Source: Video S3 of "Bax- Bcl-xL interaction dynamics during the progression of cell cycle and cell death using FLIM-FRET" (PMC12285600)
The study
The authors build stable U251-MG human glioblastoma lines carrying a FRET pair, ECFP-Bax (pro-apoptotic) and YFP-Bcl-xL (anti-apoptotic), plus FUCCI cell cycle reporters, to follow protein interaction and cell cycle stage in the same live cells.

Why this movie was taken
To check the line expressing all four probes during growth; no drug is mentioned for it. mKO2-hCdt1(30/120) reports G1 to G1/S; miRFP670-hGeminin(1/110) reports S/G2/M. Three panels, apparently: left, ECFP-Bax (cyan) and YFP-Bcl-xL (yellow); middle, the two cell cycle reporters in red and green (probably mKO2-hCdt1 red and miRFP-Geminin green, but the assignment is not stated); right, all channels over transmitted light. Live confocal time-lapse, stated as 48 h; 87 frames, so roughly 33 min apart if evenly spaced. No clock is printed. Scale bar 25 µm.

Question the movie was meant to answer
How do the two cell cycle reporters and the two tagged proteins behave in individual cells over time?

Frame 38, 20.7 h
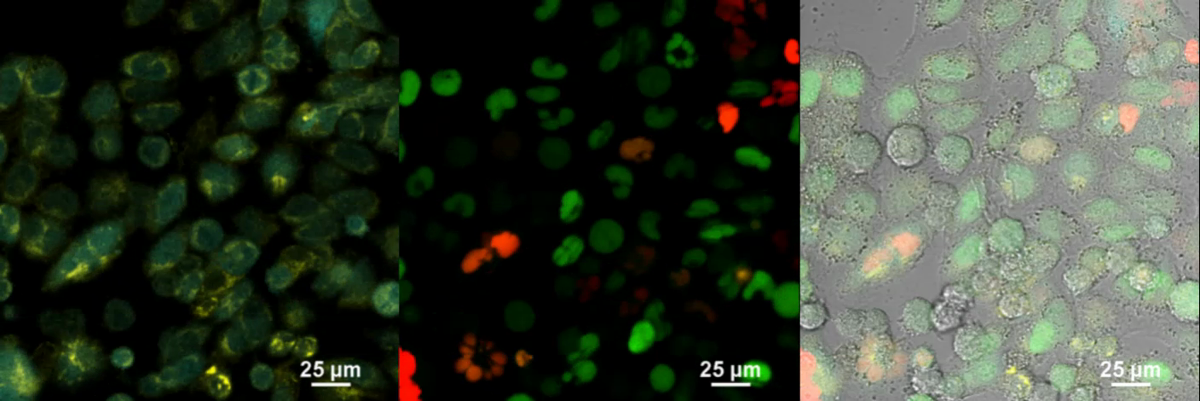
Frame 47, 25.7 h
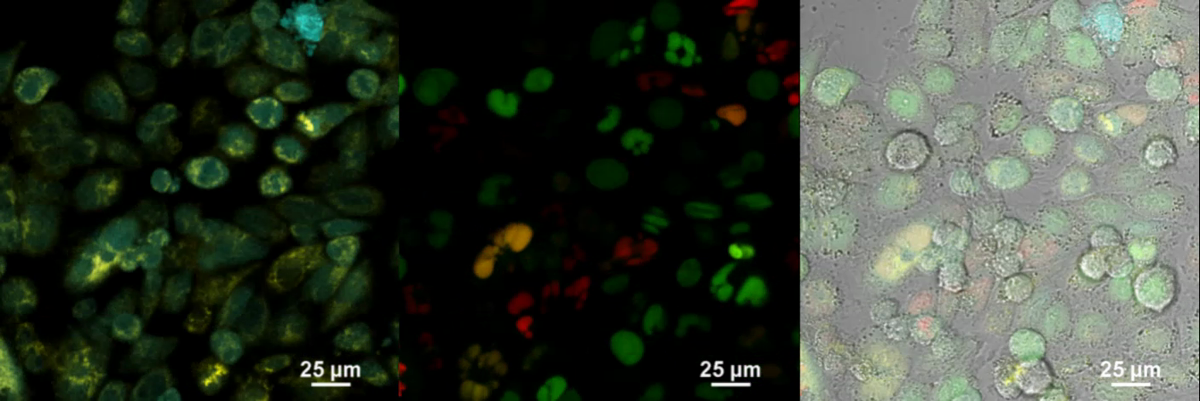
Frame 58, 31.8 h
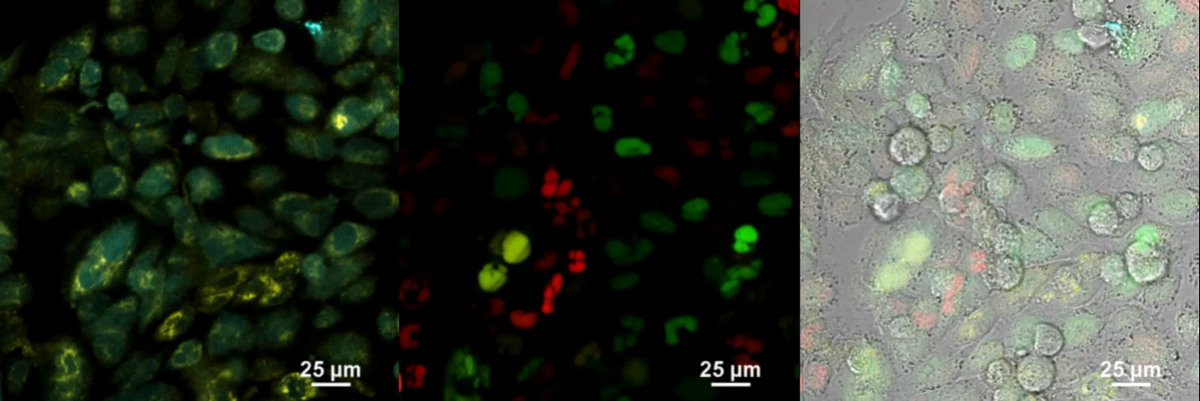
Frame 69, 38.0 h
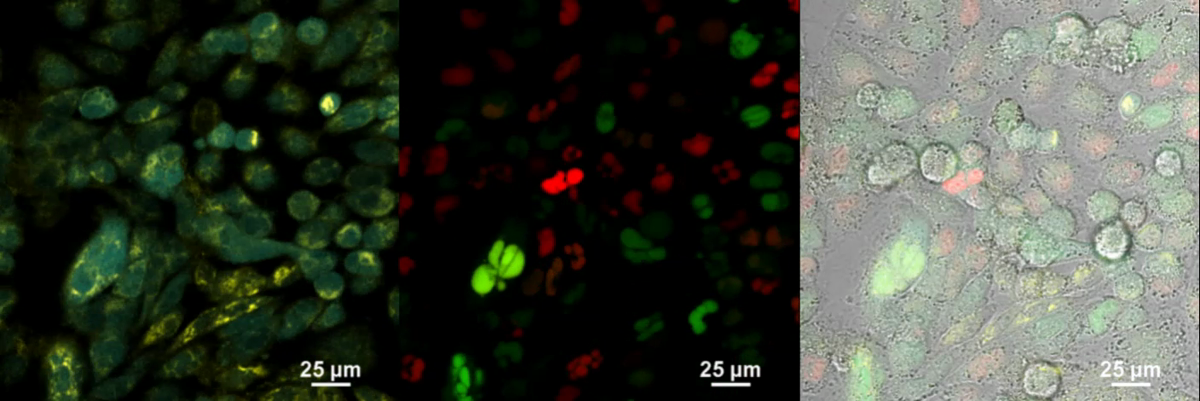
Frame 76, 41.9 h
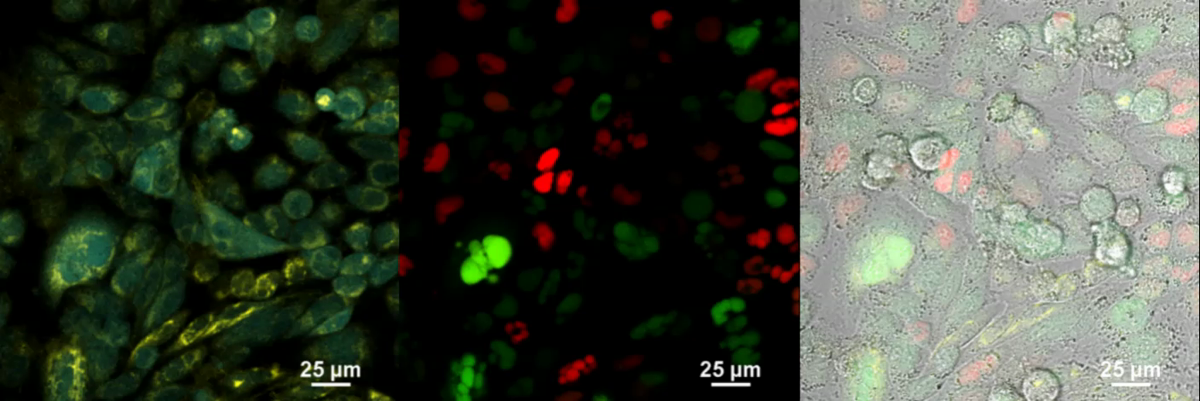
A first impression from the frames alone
Cdt1-to-geminin handover stretched to more than 20 h in one multinucleate cell. Seen: after failed division both main nuclei carry Cdt1 only. They become mixed by about 20-26 h, mostly geminin by 38 h, and keep rising in geminin to the end, in step with each other. Small nuclei in the same field make the swap in 1-2 h. Known: the Cdt1 fragment should be destroyed quickly once SCF-Skp2 acts in S phase. Inference: either geminin accumulates while the nuclei have not started replicating (APC/C-Cdh1 off, S phase delayed), or Cdt1 destruction is too weak for the amount expressed. A long state with both reporters present would make FUCCI staging misleading in polyploid cells, which matters for a study that bins Bax-Bcl-xL binding by stage.

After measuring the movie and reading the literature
Failed division followed by very slow cell-cycle-marker switch
In one cell that tried to divide and fused back together with several nuclei, the fluorescent marker for "before DNA copying" took about 21 hours to give way to the "DNA copying and after" marker, against 1.7-5.6 hours in 29 other tracked nuclei; a second cell that failed to divide took about 12 hours, and the cause is untested.

What cannot be tested comes first: the movie has no marker of DNA replication, ploidy or Skp2, and no raw intensities. The slow handover is seen; its cause is inferred.

The cell left of centre begins with a large four-lobed nucleus positive for the geminin reporter. It rounds up, forms two bridged halves at about 10-12 h, and these merge into one cell by about 15 h. So division failed, but the cell was already abnormal and probably already polyploid (inference).

Its nuclei then show Cdt1 alone, gain geminin from about 17 h, and slowly lose Cdt1. The red share falls from above 0.75 to below 0.25 in 21.2 h in one main nucleus and 20.7 h in the other, in near-perfect step (r=0.998). Twenty-nine other tracked swaps took 1.7-5.6 h, median 2.8 h, so the reader's 1-2 h was too short. Red alone agrees: half-life 23-33 h against a median of 1.8 h. Most bright green nuclei elsewhere carry 10-12% red, against 43-44% here, and red is not clipped, so bleed-through and saturation do not explain it until the last few hours.

The contrast depends on the measure. By time with both raw channels above 30, the brightest mononucleate nucleus reaches 10 h, against 24-30 h here.

The second failed division I followed re-formed as a ring of nuclei and took about 12 h, though dimmer. That is 2 of 2, without a systematic search. Against a simple link to nuclear shape, a many-lobed nucleus was mixed for only 5.6 h and a ring-shaped one turned from yellow to green within about 3 h. Geminin rising before Cdt1 falls also occurs in ordinary bright cells.

Two causes remain close. A stretched G1/S and early S in a newborn polyploid cell (about 0.5) fits published work: newborn tetraploid cells have a longer early S (PMC8986533). Reporter overload (about 0.4) is supported by slower decay in brighter nuclei (Spearman 0.68) and a mid-phase red plateau, and weakened by a brighter nucleus that crossed over in 5.6 h. Late clearance with a 4 h half-life shows delay, not loss.

In the passages and figures examined, including Fig. 3 and Fig. S3, the source paper does not mention this. Its other movies lack the second reporter. For these two cells, red/green staging would have been ambiguous for half a day to a day; how common this is was not measured.

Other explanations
1. Degradation overwhelmed by the amount of reporter, with continued synthesis (0.4). For: decay half-life against peak red, Spearman 0.68 (dim tracks near zero inflate this); red plateau in mid-phase; a large cell holds more reporter than its concentration shows; track 29, the brightest, was double positive 10 h. Against: track 29 still cleared with a half-life of about 2.4 h; peak level does not predict swap time (rho 0.15, p 0.43); the dimmer ring cell (about 110) took 12 h. Not separable from the main explanation here, and both may act.
2. Bleed-through, saturation, bleaching or display scaling (below 0.05): R/G 0.43 against 0.10-0.12, red not clipped, neighbours rising. Raw channels were not available.
3. Focus and thickness changes (below 0.05 as the source of the slow ratio): they explain the 31 h bump in both channels and the area jump at f62-68, not the ratio.
4. Fusion with a cell of another phase (below 0.05): the merging halves come from one mitosis.
5. DNA-damage delay after the bridge: compatible with the main explanation, not testable here.

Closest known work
Nearest, PMC8986533 (opened): Gemble et al. 2022. Newborn tetraploid cells with FUCCI and PCNA imaging: longer early S, fewer replication sites, replication factors including CDT1 do not scale up, G1 only slightly longer. What is left as new: a half-day to day-long double-positive reporter state after a spontaneous failed division, seen in two U251 cells.
PMC5177773 (opened): FUCCI in paclitaxel-induced giant ovarian cancer cells, yellow read as G1-to-S. Same: FUCCI time-lapse in multinucleate cells. Differs: drug-induced; no handover time in the passages read.
PMC10958192 (opened): Cdt1(30/120)/geminin pairs respond to SCF-Skp2 and APC-Cdh1, and yellow HeLa cells had 2-4 C DNA, so ordinary yellow cells include S phase. Differs: no slow case.
PMC13672370 (opened): mitotic slippage against cytokinesis failure; nuclear deformation, no FUCCI handover in the passages returned.
PMC7614657 (abstract only): full-length CDT1 persists into early S; a different ligase from this fragment.
PMC9865596 (abstract only): multinucleate slow-cycling cells in irradiated glioblastoma lines including U-251.

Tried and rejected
Bleed-through, saturation and bleaching as sources of residual red: rejected. Concentration of reporter as the only cause: not sufficient on swap time, but not excluded as a contributor. Nuclear shape alone as the cause: rejected, a many-lobed nucleus was mixed for 5.6 h and a ring-shaped one turned green by f32. Pure dilution by nuclear growth: not accepted, focus is not controlled and summed red falls at both ends. Asynchronous nuclei: rejected, r=0.998. Reader's '1-2 h' reference: corrected to a median of 2.8 h. Repeat in S1/S2: no second reporter.

